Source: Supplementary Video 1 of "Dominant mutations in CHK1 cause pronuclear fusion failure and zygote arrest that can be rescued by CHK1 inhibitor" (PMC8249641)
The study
The authors look for genetic causes of infertility in women with repeated failed IVF or ICSI attempts. They find heterozygous variants in CHK1, a cell cycle checkpoint kinase, and study their effects in mouse zygotes, cultured cells and donated human zygotes, with and without the CHK1 inhibitor PF477736.

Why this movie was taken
It is the time-lapse record of the human test. Fertilised eggs were donated by patient III-2 of Family 1, who carries CHK1 c.1136G>A (p.R379Q). Top row, Control: two untreated zygotes (Ctrl-1, Ctrl-2). Middle and lower rows, PF477736: five fresh zygotes (PF-1 to PF-5) treated right after pronuclei formed. Each panel shows one embryo in grey-scale, with no fluorescent marker described. The dose used on human zygotes, frame interval and scale are not given in the main text. Tiny corner time stamps cannot be read reliably, and the control and treated clocks may not match.

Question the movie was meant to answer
How does each zygote behave over time in culture, and does this differ between untreated and PF477736-treated zygotes?

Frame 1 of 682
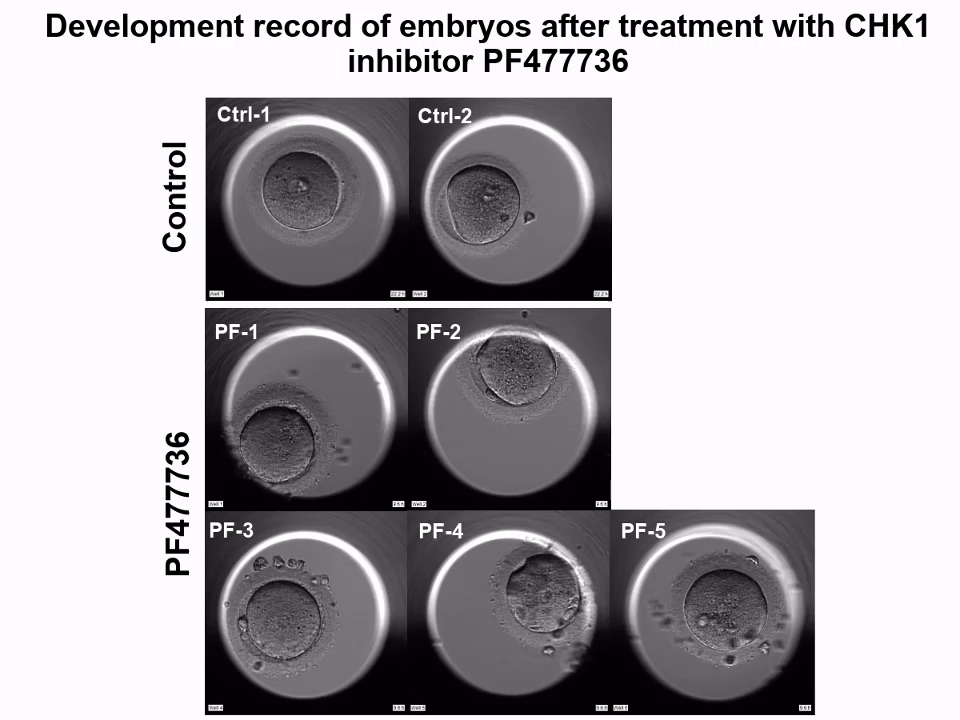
Each panel holds one human zygote: a large cell with granular cytoplasm, enclosed by the zona pellucida, with leftover cumulus cells or debris clinging to some. After fertilisation, the maternal and paternal genomes sit in separate pronuclei, replicate, and move together. CDK1–cyclin B then dissolves the pronuclear envelopes and drives the first mitosis. CHK1 sets the brake on that step. In other cells, ATR activates it when replication is incomplete or DNA is damaged, and it restrains the CDC25 phosphatases so that CDK1 stays inhibited.

These eggs come from a carrier of p.R379Q, which lies in CHK1's C-terminal regulatory region, known to restrain the kinase domain. If the variant leaves CHK1 overactive, zygotes should stall with pronuclei intact, and PF477736 should release them. If it weakens CHK1, the inhibitor should not help.

All seven are still single cells, with no cleavage furrow. Ctrl-1 and Ctrl-2 show rounded central structures that are probably pronuclei with nucleolar precursors. PF-3 and PF-5 show small clusters of bright dots near the centre, also probably nucleolar precursors; PF-4 has fainter detail, and PF-1 and PF-2 are unclear in this focal plane. Small bodies beside PF-2 and PF-3, inside the zona, are probably polar bodies. The control clock reads 22.2 h and the treated clock 9.6 h, so one frame does not compare equal ages, nor can it tell a normal interphase from an arrest.

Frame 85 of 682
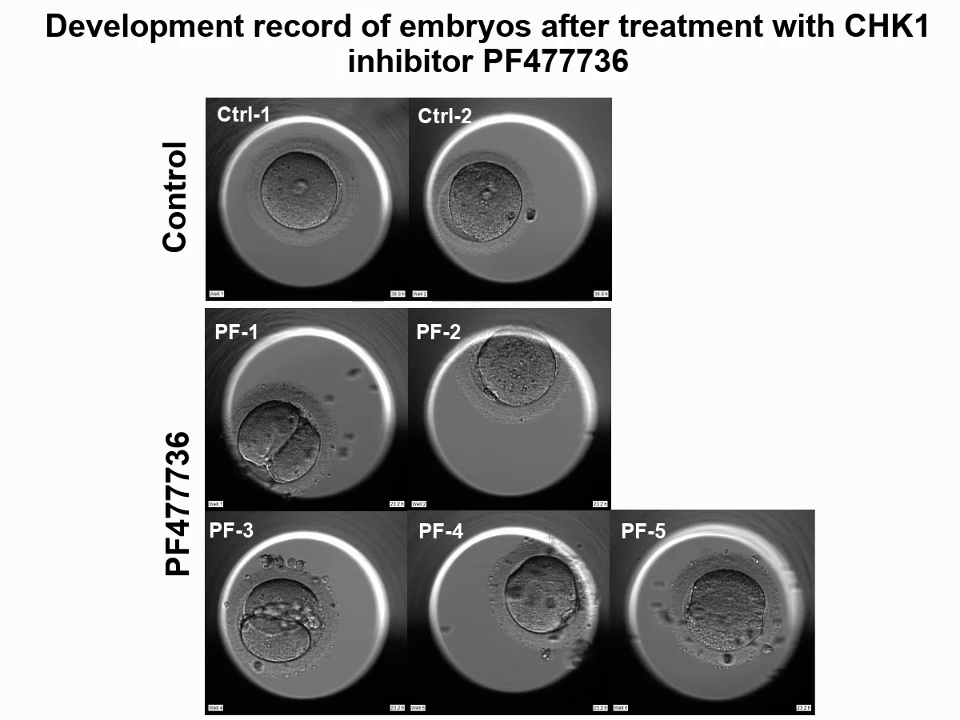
PF-3 and PF-1 dissolve their pronuclei and then complete the first mitotic division, while both untreated zygotes remain single cells with pronuclei. PF-3's dotted, outlined pronuclei vanish at about 18 h on the treated clock and two blastomeres are complete by 20.7 h; PF-1's vanish at about 20 h and it is two-celled by 22.7 h. That is roughly two and a half hours from envelope breakdown to cytokinesis in both. Ctrl-1 and Ctrl-2 keep their rounded central structures throughout, to about 36 h on their own clock, which fits pronuclei whose envelopes have not broken down.

This contrast favours the overactive-CHK1 idea: blocking the kinase would probably let CDC25 activate CDK1, allowing pronuclear breakdown, spindle assembly and then cytokinesis. The movie shows the pronuclei disappear and the cells divide, not the kinase activity or the spindle, and the two groups' clocks may not match.

PF-3 gathers small rounded bodies along its cleavage plane after dividing, probably cytoplasmic fragments shed from an unstable cortex. Fragmentation is common in human embryos, so it cannot be pinned on the drug or on damaged DNA. PF-5's pronuclei also vanish, between about 19 and 20 h, and its sides then flatten at 23 h, so it is probably in mitosis. PF-4 still shows two pronuclei, now fading, and PF-2 has not cleaved, so the response is not synchronous.

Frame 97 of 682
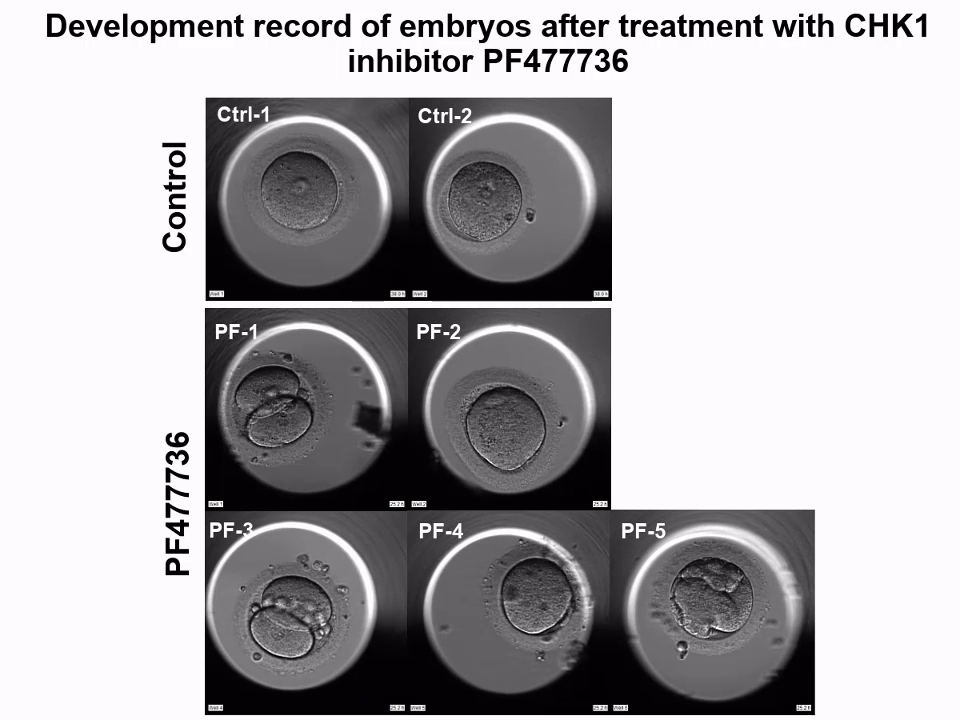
PF-5 now enters cytokinesis, the third treated zygote to do so, and its cortex is strikingly unstable. Its surface first breaks into blebs around most of the circumference, then ruffles unevenly, and finally deep clefts cut inward and leave irregular lobes rather than two clean halves. Cleavage needs actomyosin contraction focused at the spindle midzone. Here contractility is probably spread around the cortex, or the spindle has specified more than one furrow. Entering mitosis with under-replicated or damaged DNA, as CHK1 inhibition can cause in other cells, is one possible reason. An extra pronucleus, hinted at by a faint third cluster of nucleoli earlier, is another, and human zygotes can also cleave this way without the drug.

PF-1 and PF-3 remain two-celled. PF-1's blastomeres round up and then press together again, with small fragments at their junction, while PF-3 keeps its fragments. PF-4's two pronuclei, last outlined at about 23 h, are gone by 23.8 h, so it has probably entered mitosis too, though it shows no furrow. PF-2 tapers toward one end and is also uncleaved. Ctrl-1 and Ctrl-2 still hold their central pronucleus-like structures, strengthening the case for a block before pronuclear breakdown.

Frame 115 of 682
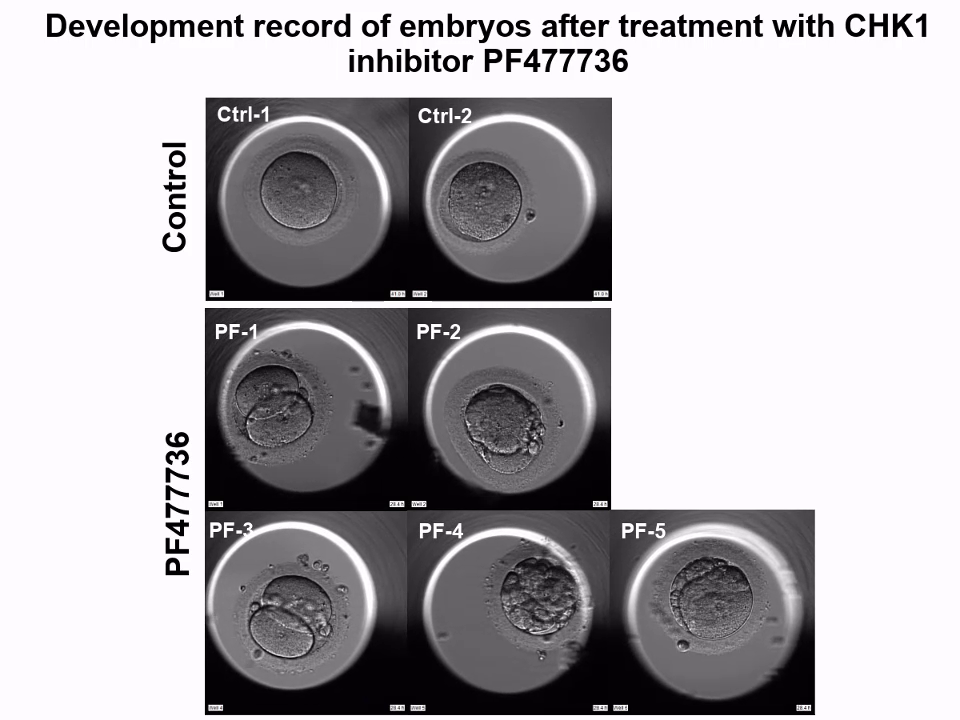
PF-4 and PF-2 now leave their quiet single-cell state, but instead of making one furrow their cortex becomes unstable all round. PF-4 starts first: blebs ring the cell at about 26.6 h, then spread across it until it looks like a mass of small, membrane-bound fragments. PF-2 stays smooth until about 28 h, then abruptly blebs and sheds fragments around a shrunken main body. The likely cause is mitotic contractility without a spindle midzone to focus it, perhaps because chromosomes are damaged or spindles disorganised. PF-4's blebbing begins about three hours after its pronuclei faded, close to the delay between fading and cleavage in PF-1 and PF-3, so it falls when cytokinesis would be expected. Dying cells also bleb, and PF-2's pronuclei could not be followed, so mitosis is less certain there.

PF-5's clefts do not hold: the lobes draw together, leaving one large rounded body capped by smaller cells or fragments. PF-1 and PF-3 remain two-celled.

Both controls stay smooth and undivided. Their central structures look fainter now, though a focus shift could explain that, so pronuclear breakdown cannot be claimed. CHK1 inhibition probably releases the block, but release does not ensure orderly division.

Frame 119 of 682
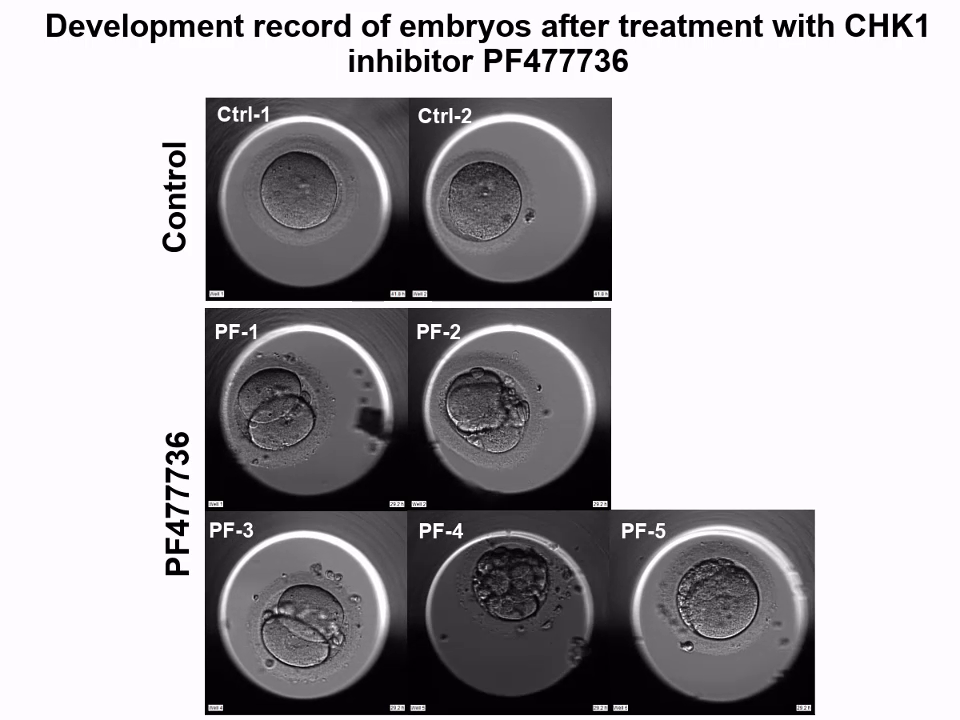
The cortical storms in PF-2 and PF-4 are subsiding, and both settle into compartments of very unequal size. PF-2's blebbing main body smooths into one large cell-like lobe facing a smaller one, with a band of fragments between them, so a displaced or incomplete furrow has probably partitioned the zygote. PF-4's many small bulges give way to fewer, larger rounded bodies among small fragments. I called those bulges membrane-bound, but many were probably blebs still joined to the cell, which were then pulled back as actomyosin reassembled beneath the membrane. Whether PF-4's bodies hold nuclei cannot be seen, so they cannot be counted as blastomeres.

PF-5 rounds up further into one dominant smooth body with small fragments along one side, consistent with regressed cytokinesis, which could leave more than one nucleus in one cell. PF-1 and PF-3 stay two-celled. Both controls remain undivided and smooth, with faint central detail still present, so the block there persists.

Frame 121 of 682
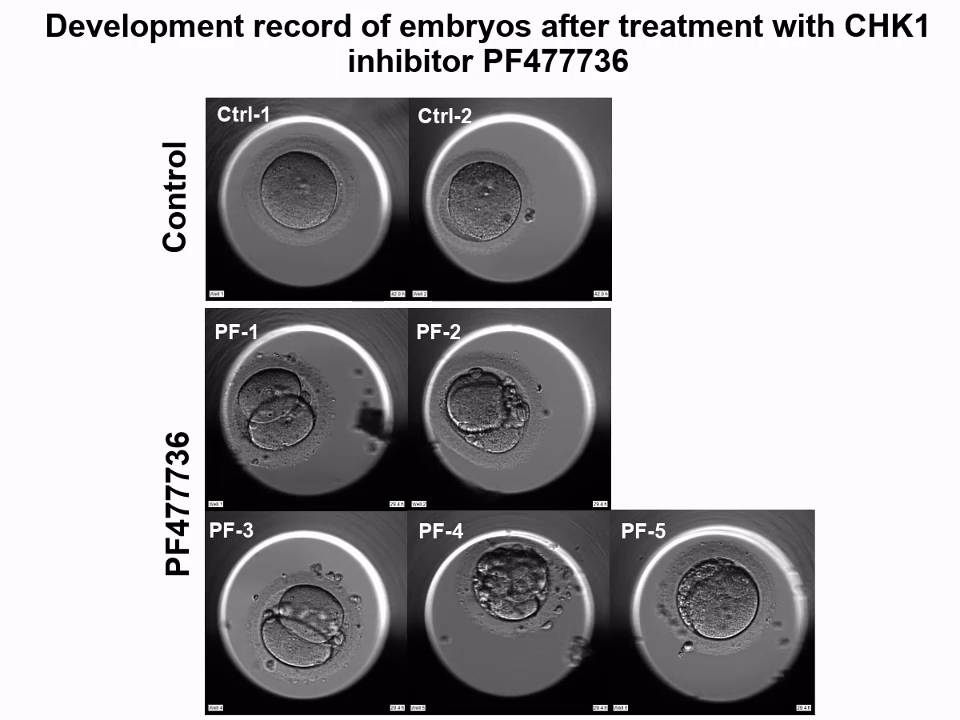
PF-4 probably holds its arrangement through this brief step. A large lower lobe and the cleft above it are in place at the start and the end, so the more mottled look of the bulges above them is better explained by the change in lighting and depth than by new contractions. Whether all its compartments are closed off still cannot be seen.

The other treated embryos barely change, as expected when the treated clock advances only from 29.2 to 29.4 h. PF-2 keeps its large lobe, smaller lobe and band of fragments, so that partition is holding for now. PF-5 remains one dominant body edged by fragments, and PF-1 and PF-3 stay two-celled.

Both controls remain undivided, with small central detail still visible, particularly in Ctrl-2. Ctrl-1's central structure has lost the clear round outline it had at about 38 h, so its envelope may be changing shape or lying out of focus. Their clock reads about 42 h, well past the usual first cleavage in human zygotes if timed from insemination, which would make a true arrest more likely than a simple lag.

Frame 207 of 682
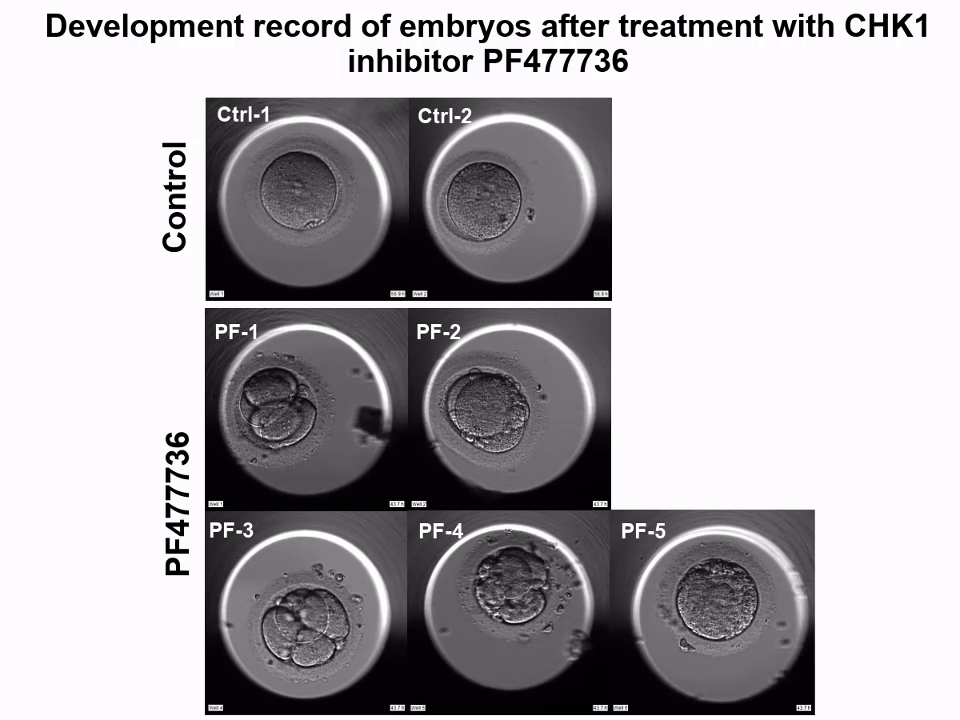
PF-3 and PF-1 go on to a second round of cleavage, so at least these two embryos can cycle again after release, probably running on maternal stores. PF-3 goes first and in sequence: one blastomere divides at about 31.2 h and its sister by 31.7 h, leaving about four blastomeres around its fragments. PF-1 holds at two cells until 34.4 h, then passes through a stormy mitosis: its surfaces ruffle and bleb until the cell boundary is hard to see at about 35.5 h, and smooth again by 36 to 37 h. It emerges at least three-celled, though overlap hides the exact count. So cortical blebbing at division does not by itself prevent partition.

PF-5 shows no lasting partition. Its large body smooths, then at about 37.5 to 39 h roughens with small blebs across the surface and stays that way. A second mitotic attempt without a focused furrow is possible, but such prolonged blebbing also fits degeneration. PF-2 remains one dominant body with a smaller lobe. PF-4's bulges coalesce from about 31 to 34 h into a few large, overlapping lobes, with a distinct lower one and some fragments, and these then persist; nuclei cannot be seen in them.

Both controls remain undivided as their clock reaches about 57 h, which makes true arrest much more likely. Ctrl-1 develops a small crease at its edge from about 45 h, and its central detail is drawn out into faint streaks, so intact pronuclei can no longer be confirmed.

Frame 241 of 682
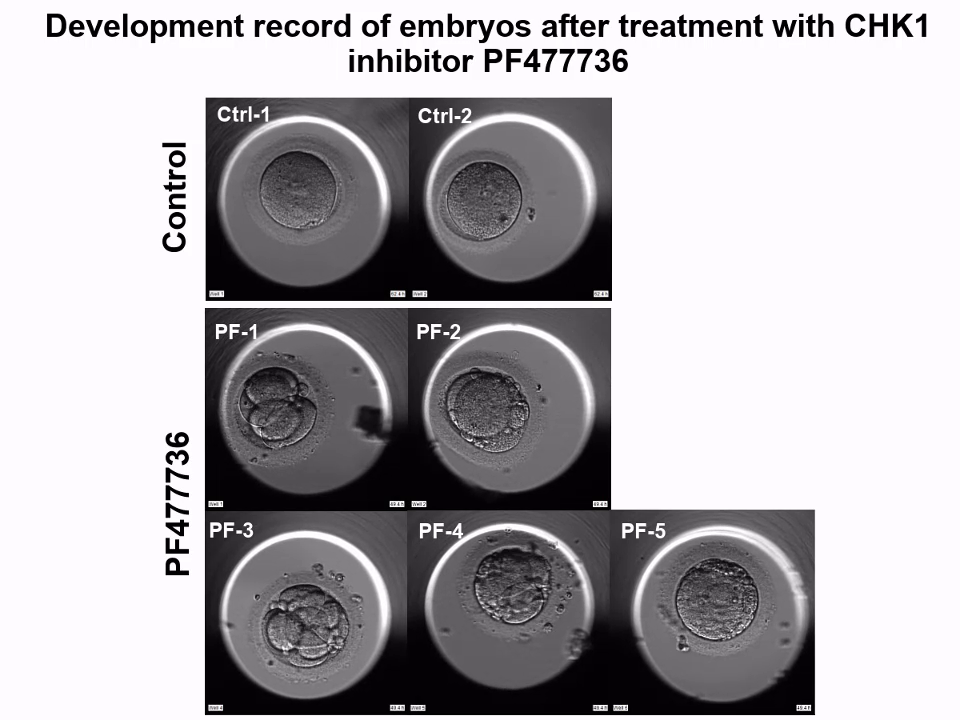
PF-3 probably begins a third round of cleavage, so at least one released embryo keeps cycling. Its blastomeres shift against each other at about 45 to 46 h and settle again as roughly four cells. Near 48 h their surfaces roughen together, and by 49.4 h several smaller rounded outlines replace the large ones. The timing suits the usual human step from four toward eight cells, though fragmentation could produce some of these outlines and overlap prevents a count. In human embryos the major activation of the embryonic genome occurs around this stage, so maternal supplies must still carry much of the work.

PF-1 does not divide again, and PF-2 keeps its dominant body, smaller lobe and fragments. PF-4 keeps its few large lobes with a cleft around the lower one; its creased look at the very end comes with a change of depth. PF-5 stays coarse and undivided for many hours, which fits degeneration better than a second mitosis.

Both controls remain single cells with an unbroken surface to about 62 h, apart from the small crease at Ctrl-1's edge. Their intact cortex argues against overt breakdown and supports a stable arrest.

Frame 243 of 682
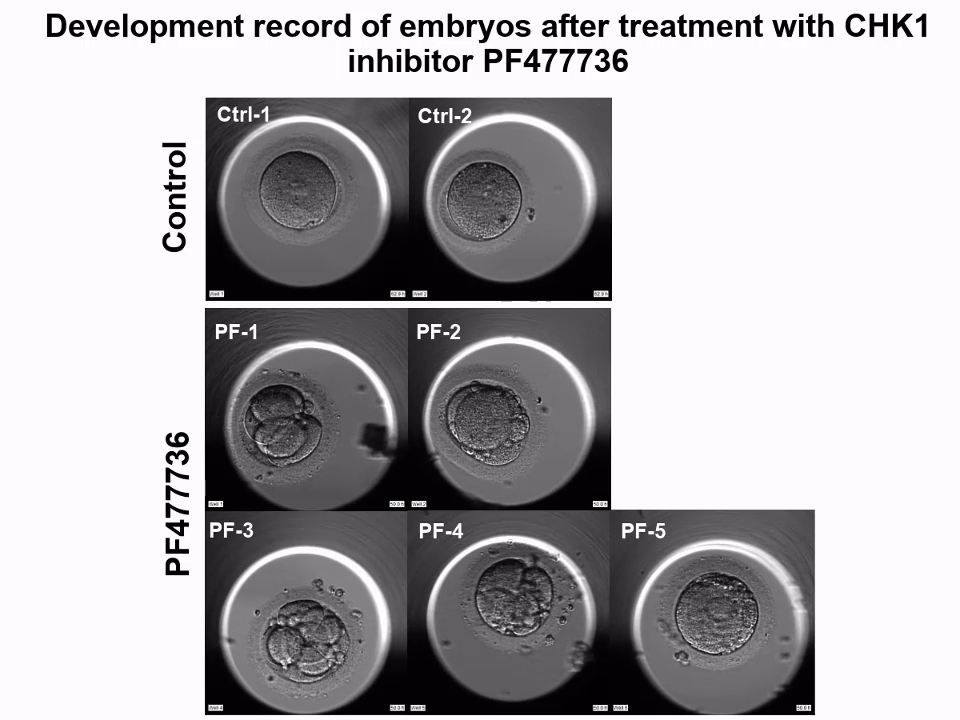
PF-4's few large, cell-like compartments come clearly into view, but they are probably not new. At 49.4 h its surface looks crowded and creased; by 50.0 h about three smoother lobes meet along distinct clefts. All the treated wells shift together over this half hour, as if the dish was handled, and PF-4 had already shown large lobes and a lower cleft for many hours, so refocusing or a turn is the likelier explanation than a furrow closing just now. Lobes that last this long suggest that its cytoplasm is at least partly divided, although nuclei still cannot be seen, so they cannot be called true blastomeres.

The other treated embryos change little. PF-3 keeps its crowded blastomeres and fragments, PF-1 remains at least three-celled, and PF-2 keeps its dominant body. PF-5 stays coarse and undivided. Both controls remain single cells near 63 h, so the contrast in cleavage persists.

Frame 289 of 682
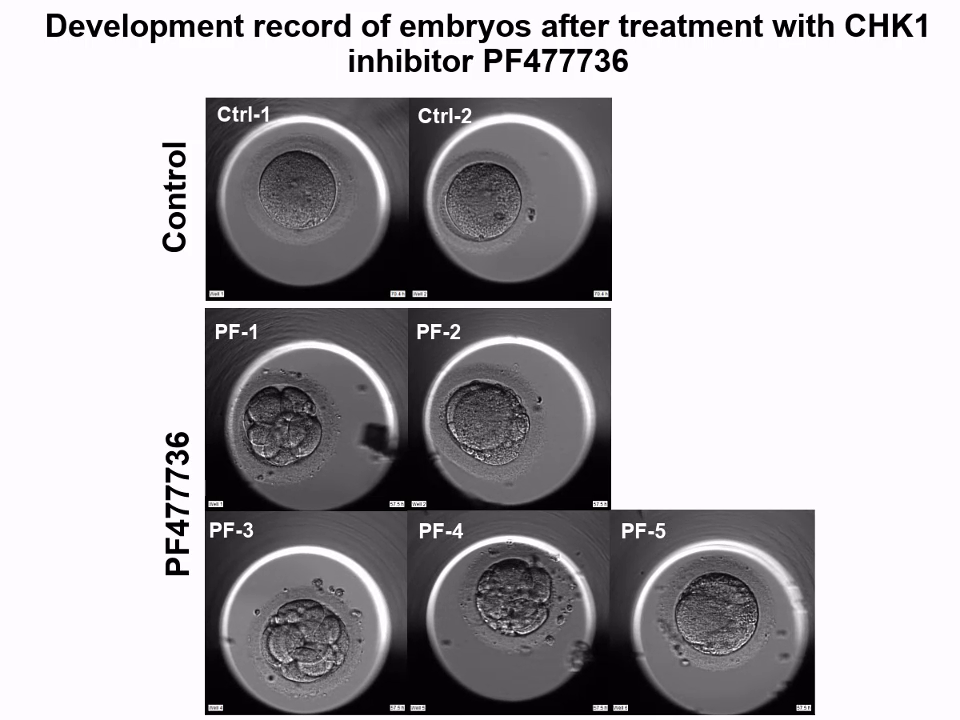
PF-1 resumes cleavage, so a second released embryo passes through what is probably its third round of division. Its large blastomeres hold steady until about 52 h and shift against one another by 53.5 h. Extra outlines appear near 55 h, surfaces crease at about 56 h, and by 57.5 h roughly six to eight rounded blastomeres surround a central junction. This near-even pattern suggests focused furrows, and implies PF-1 had been about four-celled, with overlap hiding one. It follows PF-3 by several hours, so each embryo seems to keep its own cycle timing.

PF-4 makes no new division. The clefts between its large lobes and the one around its lower lobe blur and sharpen but can still be traced to 57.5 h, over a mottled interior, so some partition is lasting without orderly cleavage. PF-3 keeps its blastomeres with little change, PF-2 its dominant body and fragments, and PF-5 its coarse, undivided cytoplasm.

Both controls remain single cells to about 70 h, so they have missed the several cycles PF-1 and PF-3 have completed.

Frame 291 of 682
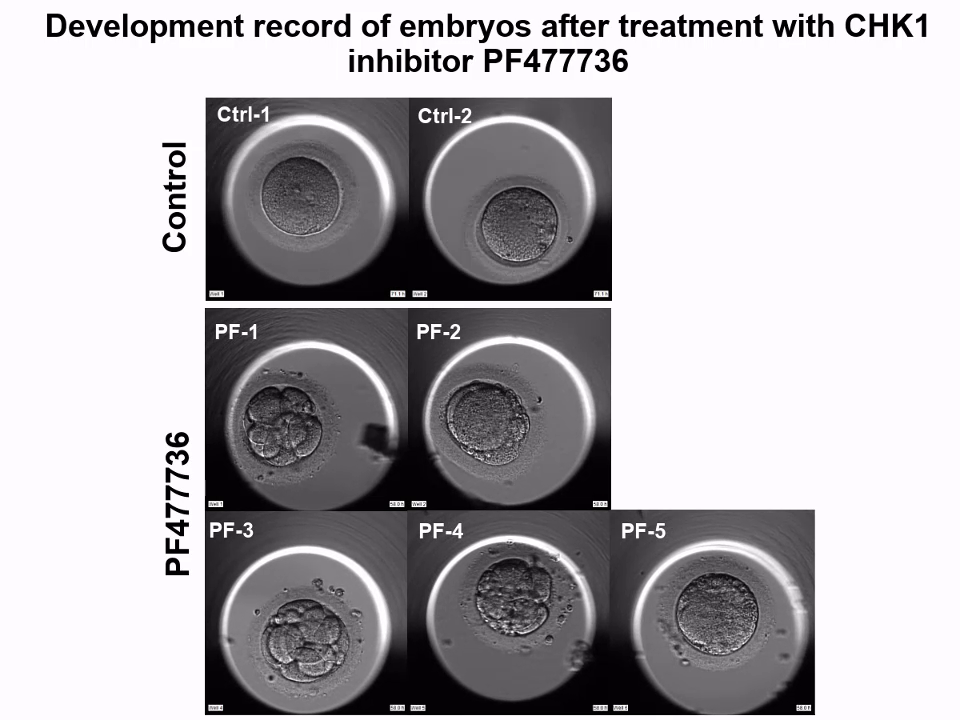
Neither control divides. Ctrl-2 is displaced and probably rotated within its well, and Ctrl-1 shifts slightly, as their clock moves from about 70.4 to 71.1 h. A zygote has no means of crawling inside its zona, so the dish was probably handled, perhaps for a medium change. Both cells come through with a smooth, unbroken cortex, which fits a stable arrest rather than lysis.

The new view shows small rounded detail near the centre of Ctrl-1, so pronuclei or their remnants could still be present, although no complete envelope can be traced. The bodies near Ctrl-2's edge could be vacuoles or other inclusions brought into view by the turn.

The treated embryos gain no clear new cells by about 58.0 h. PF-1's blastomeres settle slightly at their central junction and PF-3's outlines shift a little, probably through changing contacts or focus. PF-2 keeps its dominant body and fragments, PF-4 stays crowded, and PF-5 remains coarse and undivided.

